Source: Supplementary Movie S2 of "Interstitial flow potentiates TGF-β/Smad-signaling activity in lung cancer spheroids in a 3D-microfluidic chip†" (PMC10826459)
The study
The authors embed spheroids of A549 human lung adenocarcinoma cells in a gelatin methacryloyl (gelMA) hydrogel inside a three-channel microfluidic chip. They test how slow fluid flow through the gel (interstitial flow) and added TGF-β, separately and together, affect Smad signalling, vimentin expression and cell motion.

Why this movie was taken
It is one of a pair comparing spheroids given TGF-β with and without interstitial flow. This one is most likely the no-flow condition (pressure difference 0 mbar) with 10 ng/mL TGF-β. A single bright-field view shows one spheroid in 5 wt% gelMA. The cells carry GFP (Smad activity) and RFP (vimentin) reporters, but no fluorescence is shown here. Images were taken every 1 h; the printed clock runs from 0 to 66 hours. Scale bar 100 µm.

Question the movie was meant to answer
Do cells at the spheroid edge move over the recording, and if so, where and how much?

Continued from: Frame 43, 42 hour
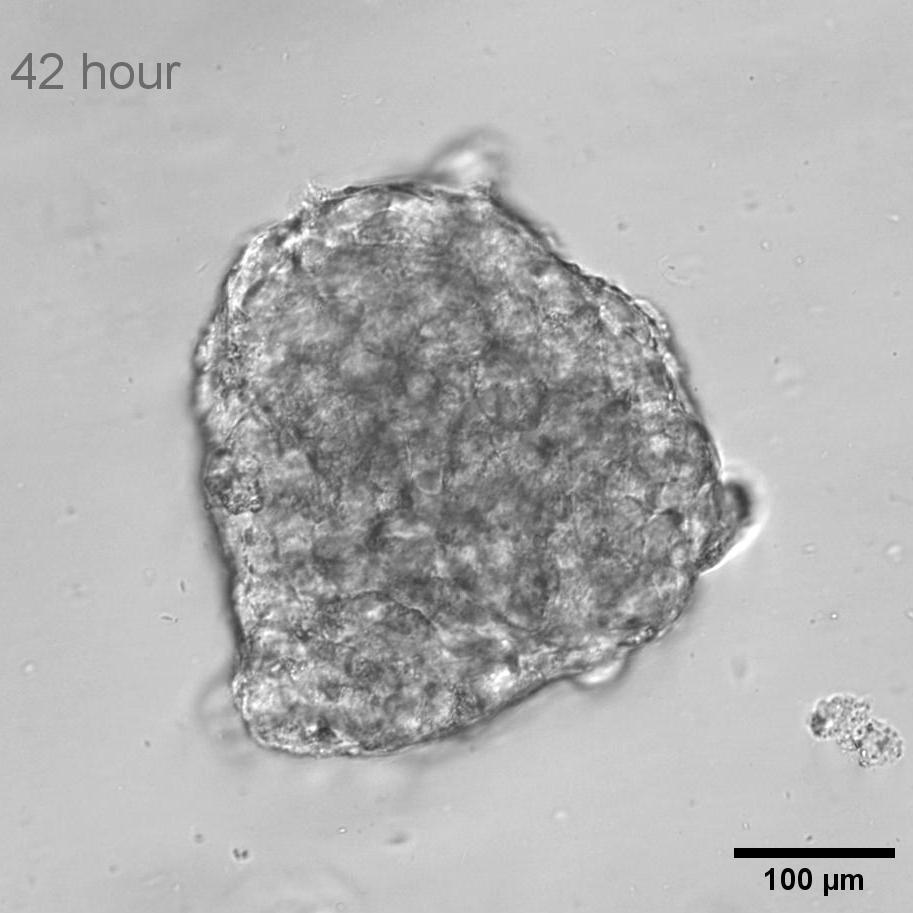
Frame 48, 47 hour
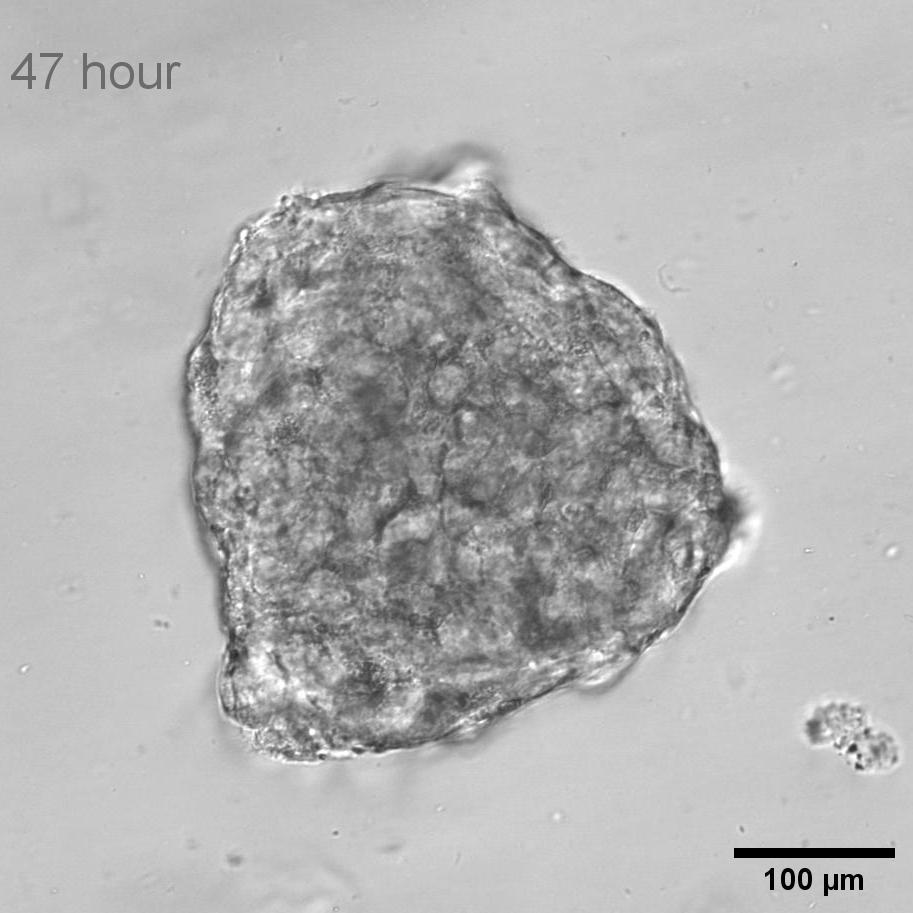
The spheroid remains cohesive at 47 h, and its surface cells are still being drawn into the common border rather than moving into the gelMA. In the rounded pair, the thin rim seen at 42 h fades by about 44 h, and the notch beneath it fills to an almost continuous edge. The outer cell becomes a pointed wedge with a broad base, but its tip has not advanced, so integrin-supported spreading along the surface or cadherin-driven integration is more likely than invasion.

The granular flank cell loses its compact outline by 45-46 h, leaving scattered dark granules. This strengthens the case for degeneration there, perhaps with uptake by neighbours.

The loose lobe bulges about 8 µm beyond the shared gel drift, almost all in the last hour as the focal plane changed. A blurred body already lay beside it at 42 h, so my account of a fully tightened lobe probably described only one plane. The end cells gain no ground; TGF-β-driven invasion is still absent.

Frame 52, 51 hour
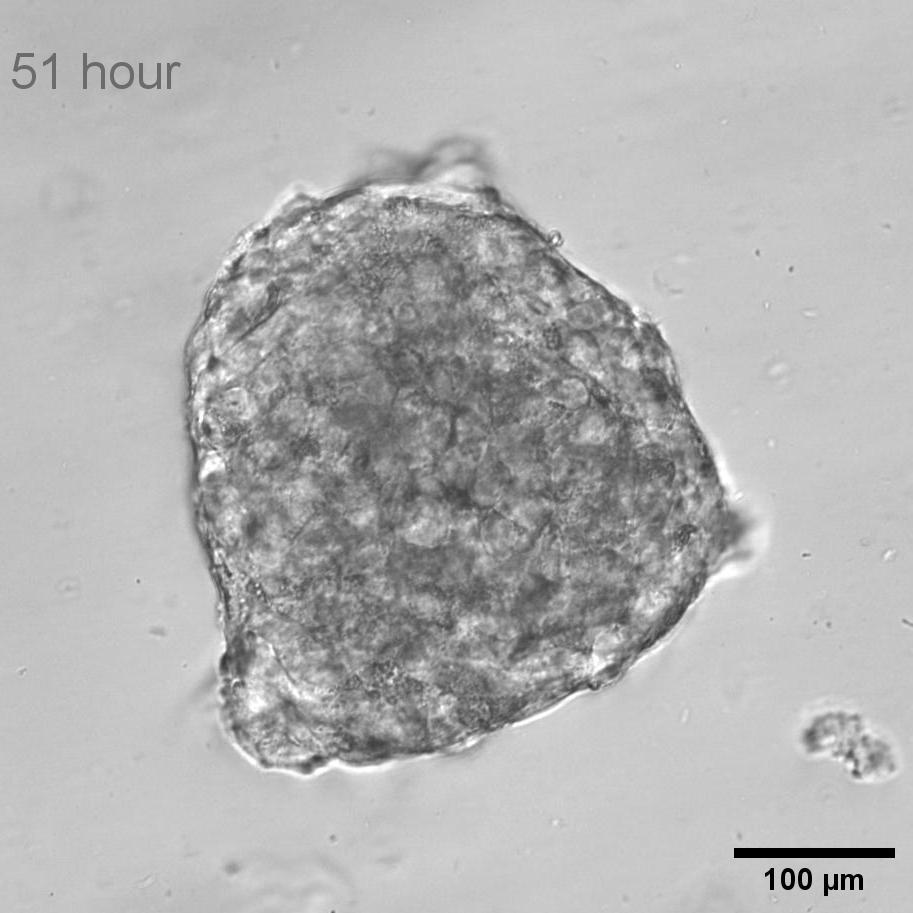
The spheroid stays cohesive, and most surface cells keep integrating into a common border. The shallow dip and shoulder on the upper flank smooth out, and the granular, uneven rim of the loose lobe becomes continuous by 48 h. That lobe barely advances beyond the 3-5 µm gel drift, so its last-hour bulge at 47 h probably owed much to focus. Cadherin adhesion and cortical tension remain the likeliest cause of this smoothing.

The end cells are the exception. Mostly at 50-51 h, their outer contour shifts outward while the gel has drifted the other way, gaining roughly 10 µm and showing a rounder arch. This could be slow displacement or swelling of rounded cells, but they are blurred, so a changed optical plane could mimic it. They show no tapered leading process.

On the upper flank near the end cells, a small round body appears on the border at 50 h and is about 9 µm wide at 51 h. It is smaller than the rounded cells nearby, so it is more likely a bleb or a fragment of a dying cell than an escaping cell.

The wedge-shaped flank cell looks slightly longer, but its blurred tip fluctuates. No intact cell is seen to detach, and TGF-β-driven invasion remains unproven.

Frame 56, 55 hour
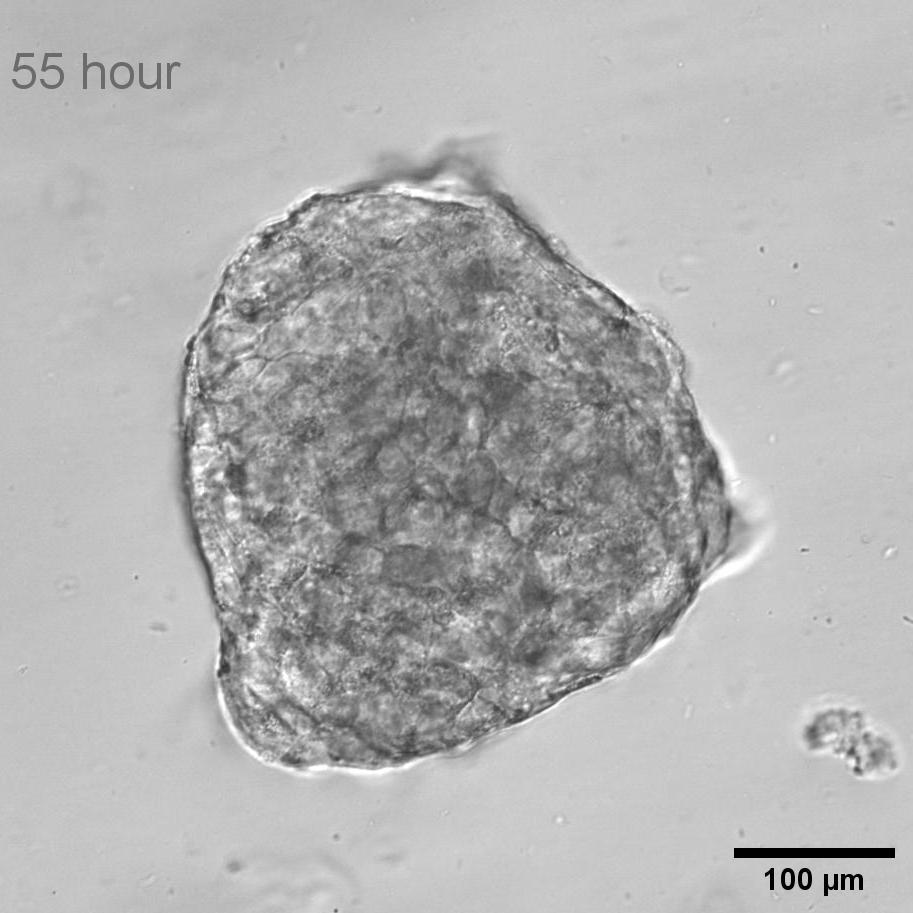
The spheroid is still tightening its surface into a continuous cell layer rather than sending cells into the gelMA. The loose lobe loses its knobbly border by 53 h and forms a smooth dome that persists to 55 h. A curved seam running inward from the notch separates its cells from the main mass from about 53 h, so they share a border without having fully mixed. The shoulder near the end cells also flattens, while gel debris drifts only about 3 µm. This fits adhesion and cortical tension, although the optical section through the spheroid also changed. The small round body on the upper flank still stands on the border at 52 h but is gone at 53 h, as a retracting bleb or a lost cell fragment would be.

Beside the wedge-shaped cell, the sharp border moves out about 5 µm while the wedge's blurred tip stays put, so its base probably joins the spheroid as neighbours spread tangentially. A shallow, pale bulge appears on the flank above it from 53 h, possibly one rounded cell or a bleb.

The end cells lose their rounded arch without advancing, so the gain I described at 51 h looks mostly optical or transient. TGF-β-driven invasion remains undetected.

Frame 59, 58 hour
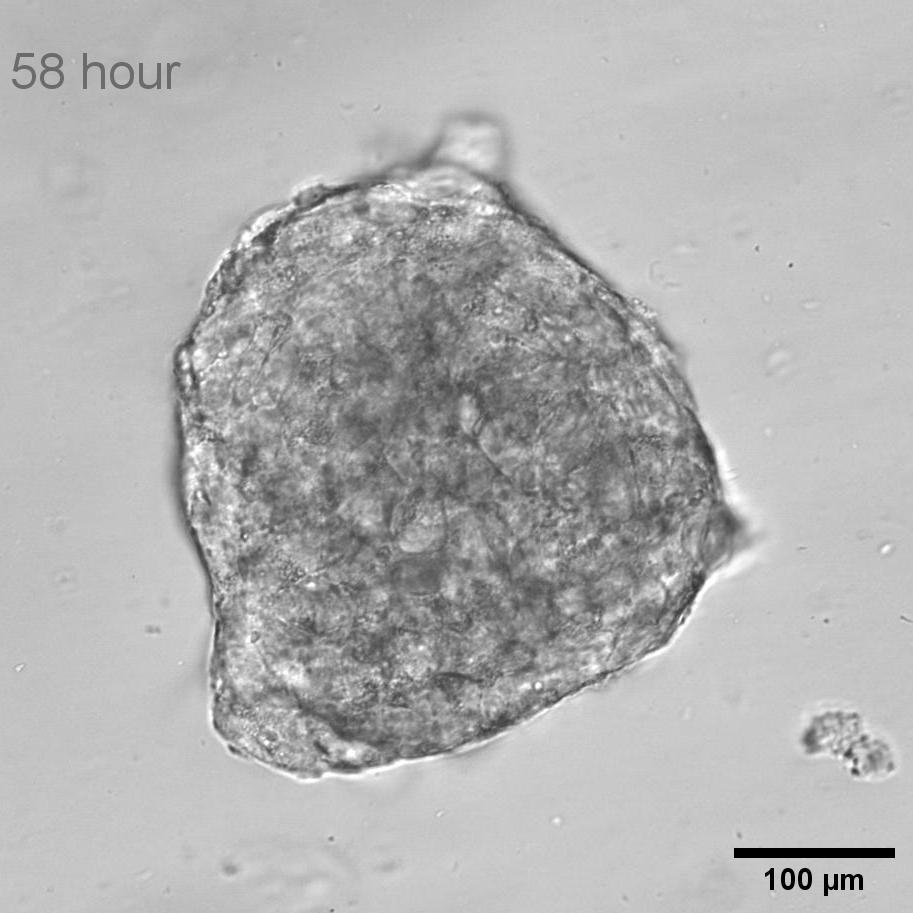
The end cells now give the strongest sign so far of movement away from the spheroid. From 56 to 58 h a rounded, translucent body rises step by step out of the low blur they formed at 55 h, becoming a blunt knob still joined at its base. Its outer edge gains roughly 10-15 µm while the gel debris drifts only about 2 µm the other way. Part of that gain is shared, because the border beneath also sits several micrometres farther out. The knob could be a cell rounding and being pushed outward, a large bleb or early blunt protrusion. It has no tapered leading process, and it is blurred, so a changed optical plane remains possible, especially as the similar gain at 51 h did not last.

The opposite flank and loose lobe bulge about 5 µm outward and look more uneven, so smoothing has partly reversed. The wedge-shaped cell darkens and narrows without its tip advancing, and the pale bulge above it fades. No cell detaches.

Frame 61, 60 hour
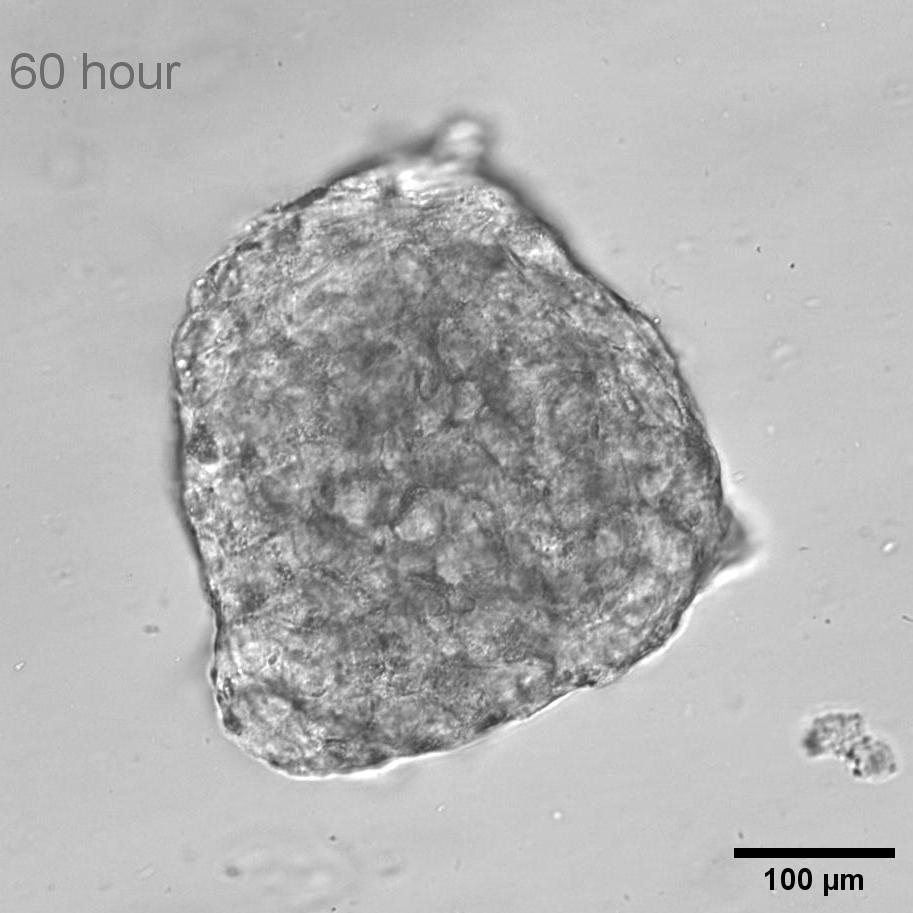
The end cells stop moving outward, so the knob that looked like the best sign of departure at 58 h has not progressed. By 59 h it tapers, and by 60 h it is roughly a quarter narrower, but its tip holds its distance from the nearly stationary gel. A protruding cell may be contracting or a bleb partly retracting, though it is blurred and the optical section has changed. Narrowing without advance weakens the case for invasion.

Surface remodelling is clearer on the flank between these cells and the loose lobe. Rounded cells bulge about 10 µm outward at its upper shoulder by 59 h; at 60 h their outlines are less distinct, but the broader border remains. A dark, granular cell just below persists at both times, possibly stressed or dying. Local rounding or rearrangement probably pushes this border outward, with focus contributing.

The loose lobe's corner draws in about 5 µm, and the wedge-shaped cell's tip fluctuates without clear advance. No cell detaches or enters the gelMA.

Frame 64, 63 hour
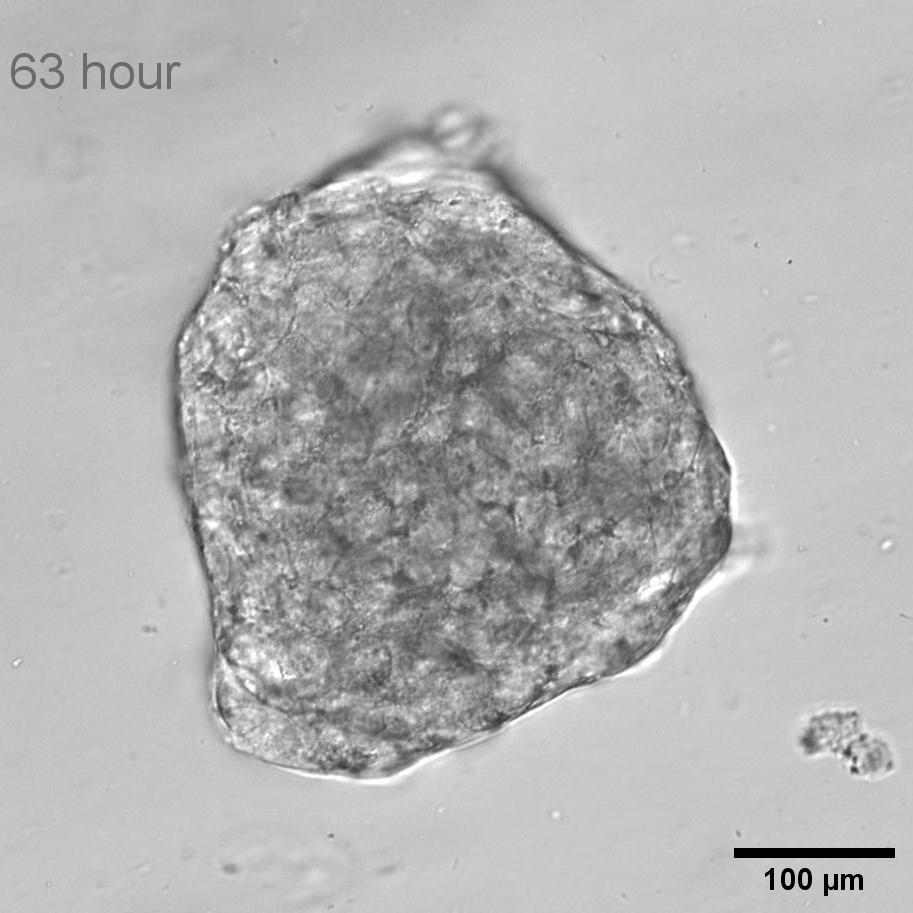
The edge cells remain attached and rearrange along the surface, with no clear invasion of the gelMA. The wedge-shaped flank cell shortens, and by 63 h an angular corner replaces most of it. The sharp border there sits about 7 µm farther out although the gel drifts about 2 µm the other way. The wedge cell is probably joining the margin, but a faint blur beyond it means the optical section contributes.

On the opposite flank, the sharp border at the upper shoulder draws in by 10 µm or more, while the corner just below holds its place relative to the gel. That bulge is therefore reshaping into an angular corner rather than simply withdrawing. The dark granular patch below appears progressively closer to the end cells. If it is one cell, it moved tangentially some 35 µm, perhaps carried by its neighbours.

The loose lobe stays attached, and at 63 h the curved seam still separates its paler, translucent cells from the main mass, so sharing a smooth border has not brought full mixing. The blurred end cells change shape without net advance.

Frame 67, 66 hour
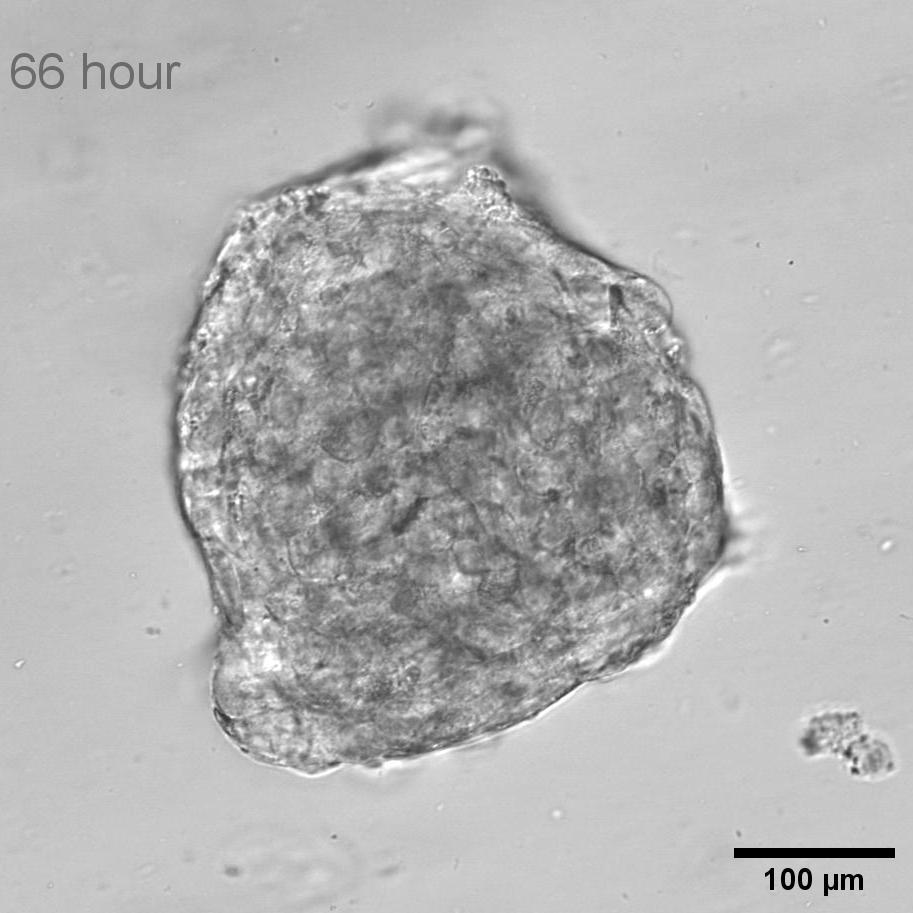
The spheroid's edge ends the recording remodelling in both directions, still without invasion. On the upper flank toward the wedge-cell site, a dark granular cell just inside the margin tapers toward the border at 65 h. By 66 h a smooth, translucent dome beside it bulges roughly 12-15 µm into nearly stationary gel, with small rounded bodies alongside. Its blunt shape suggests a rounding cell or large bleb, not a migrating front, though a changed optical section contributes. A bubbly cluster beside the end cells resembles apoptotic blebbing or attached cell fragments.

The wedge-site border retreats about 6 µm, so its advance at 63 h was not lasting. The notch beside the loose lobe deepens, supporting incomplete integration. Dark granular patches now appear in several places, making the 35 µm single-cell track doubtful.

The end cells gain no ground. The body has slowly widened, however: its projected area is about 8% larger than at 48 h and 16% larger than at 32 h, when it was near its smallest. Proliferation, looser packing or flattening could each do this. Single-edge movements over 66 h are mainly local, tangential or reversible. TGF-β signalling may be active, but no sustained invasion is visible.

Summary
A549 cells form a cohesive spheroid in gelMA. Adhesion between cells, cortical tension and confinement by the gel probably oppose any motility that TGF-β induces, though none of these was measured. At 0 h, loose lobes and rounded cells already project from the margin. The spheroid draws slightly inward by 5 h, and its margin breaks into cell-sized bumps by 14 h. A cleft opens beside the loose lobe by 17 h, and rounded cells separate visually there at 24 h. By 37 h most of the margin is taut, and at 55 h the lobe forms a smooth dome, though an internal seam still marks it. The end cells lie about 15 µm farther in at 29 h than at 28 h, with a change of plane. A rounded pair on one flank becomes a wedge and largely merges with the border by 63 h. Bulges appear at 58-60 h, and a translucent dome rises by 66 h. The projected area falls by about 9% to a minimum near 32 h, then rises about 16% to end some 5% above its start, without an intact cell visibly detaching. Focus affects the early fall more than the late rise. Smad activity and vimentin remain unknown.

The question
Yes, edge cells move, but mainly by rounding, flattening and shifting along the surface. Most displacements are about 5-20 µm and many reverse. They occur in the end cells, flank pair, loose lobe and upper flank. Comparing 0, 24, 37, 55 and 66 h shows the remodelling without sustained invasion; 58-60 h shows the end-cell knob stalling, and 66 h the late dome. This fits the authors' description of minimal edge motion without flow. In the paired flow movie, finger-like groups of cells up to about 60 µm long project from the margin, but they are there from the start, so the two spheroids did not begin alike. The movie answers partly. Focus changes, gel drift and hidden interior cells limit tracking, and hourly images can miss fast protrusions. One spheroid, with its condition inferred, cannot show what TGF-β or the absence of flow caused.

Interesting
1. The margin becomes rounder and smoother, and its concavities fill: the outline occupies about 91-92% of its convex hull early and 97% at the end. From 48 to 66 h, while gel debris stays equally sharp, the area also grows about 8%. Surface tension may round the tissue while proliferation, looser packing or flattening enlarges it. I am moderately sure of both changes, less of the causes. Test them with confocal stacks, a division marker, E-cadherin blockade and myosin inhibition, with and without TGF-β.

2. The loose lobe shares a smooth border at 55 h, yet a seam marks it from about 53 h and a notch deepens by 66 h. Its cells may adhere without mixing, perhaps because they differ in adhesion or EMT state. Confidence is low to moderate. Mosaic nuclear labels and the Smad and vimentin reporters, imaged in 3D, would test this.

3. At 66 h a blunt dome enters the gel near a faint curved mark visible since 24 h, beside a granular cell that tapered toward the border at 65 h, while a bubbly cluster sits beside the end cells. The dome could be a rounding cell, bleb or growth into a gel gap; the cluster could be dying cells. Confidence is low. Labelled gel, a membrane marker, a caspase reporter and minute-scale imaging would separate these.

